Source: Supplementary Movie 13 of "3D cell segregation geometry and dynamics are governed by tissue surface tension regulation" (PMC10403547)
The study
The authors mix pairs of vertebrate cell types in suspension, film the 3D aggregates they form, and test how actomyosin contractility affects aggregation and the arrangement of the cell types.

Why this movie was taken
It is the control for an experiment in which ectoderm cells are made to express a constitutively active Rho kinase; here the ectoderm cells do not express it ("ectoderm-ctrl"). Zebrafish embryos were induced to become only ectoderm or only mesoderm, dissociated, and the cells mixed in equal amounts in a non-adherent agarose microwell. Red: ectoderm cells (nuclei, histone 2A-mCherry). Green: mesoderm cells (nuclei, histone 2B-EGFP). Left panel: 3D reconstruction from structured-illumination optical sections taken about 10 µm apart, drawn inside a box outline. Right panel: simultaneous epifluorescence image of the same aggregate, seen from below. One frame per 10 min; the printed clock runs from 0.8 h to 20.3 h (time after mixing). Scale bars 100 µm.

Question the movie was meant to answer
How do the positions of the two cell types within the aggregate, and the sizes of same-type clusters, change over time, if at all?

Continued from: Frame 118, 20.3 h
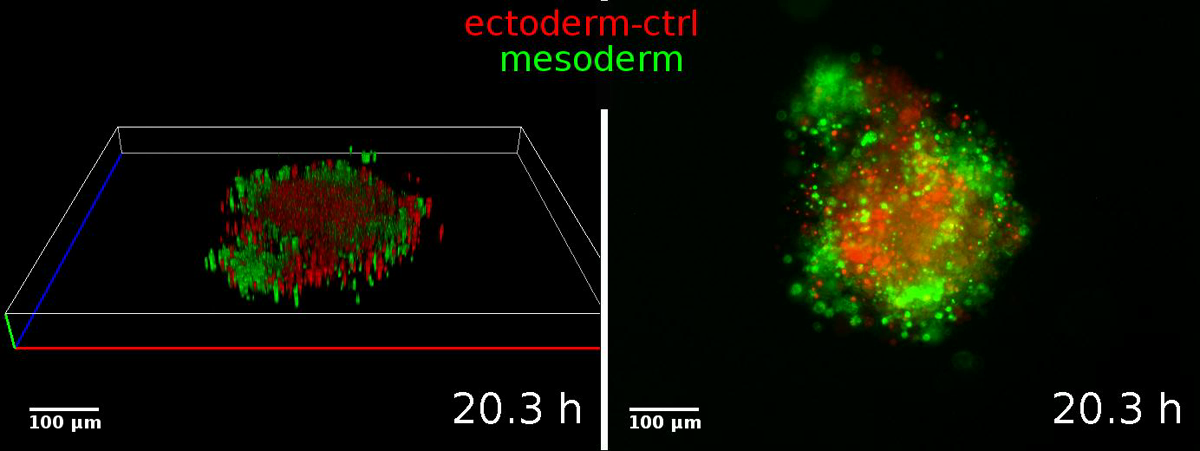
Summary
Dissociated ectoderm and mesoderm cells rebuild a tissue by clinging to each other. Cadherin contacts and cortical actomyosin tension, neither visible here, probably pull them together, and differences in tension or adhesion probably sort them. At 0.8 h the types were intermixed in a loose, ragged disc. Compaction came first: a side cleft mostly filled by 4.7 h, then protrusions sank in, taking the footprint from about 540 µm to about 335 µm by 7.8 h. Until about 6 h the types stayed intermixed from below, while small mesoderm clumps formed and dispersed. The rim lost ectoderm from about 6.5 h, and ectoderm gathered in the middle between about 8 and 10 h. Rounding reversed locally from 10.8 h, when a mesoderm-dominated lobe grew out; by 15.3 h ectoderm filled much of its neck. By 20.3 h a mainly ectodermal core was flanked by discrete mesoderm clumps, with ectoderm still exposed between them and some mesoderm signal still within the core.

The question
Yes, both change. Ectoderm shifts toward the interior and mesoderm toward the rim: there is no consistent bias to about 6 h, the rim shifts from 6.5 to 8 h, the core shifts by 10 h, and slow, uneven purification follows to 20.3 h. The typical same-type patch scale stays near 20 µm until 7.5 h, then grows to about 30 µm at 10 h and 50 µm at 20 h, with the largest domains about 100 µm across; single clumps also break up and rejoin. The movie answers the direction of sorting clearly, but cluster size only partly: nuclei overlap in depth, optical sections are coarse and single cells cannot be followed. A second untreated aggregate from the study (Supplementary Movie 5) ends the same way. The paired active Rho kinase aggregate (Supplementary Movie 14) ends with ectoderm outside and mesoderm inside, although its ectoderm was already clumped at the start. Neither movie measures tension, so tension as the cause stays an inference, supported by earlier measurements in culture (PMC5450835).

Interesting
1. The mesoderm lobe appears after compaction and persists to 20.3 h. Mesoderm caps also bulge out in Supplementary Movie 5, so the lobe is probably not an accident. High tension where the two types meet, as inferred in culture (PMC5450835), would favour separate caps; alternatively mesoderm may migrate or extend, as reaggregated zebrafish blastomeres occasionally do (PMC7416079). I am confident of the lobe, not its cause. Mesoderm-only aggregates, membrane labels and blocked convergent extension would help separate these.

2. Most compaction precedes sorting, but the two overlap: rim sorting starts at about 6.5 h, before rounding ends, and patches enlarge only after about 8 h. Sorting may need mature contacts, or simply be slower. I am moderately sure of the order, since early sorting could be hidden by overlap. Tracking sparsely labelled nuclei by light-sheet microscopy, with timed actomyosin inhibition, would test it.

3. Loose cells and bright specks of both types accumulate outside the rim, especially after 8.7 h. Poorly adhering or dying cells may be shed, which could distort apparent sorting. I am fairly sure of the accumulation, but death is a guess. A live caspase reporter and a membrane-integrity dye would test it.

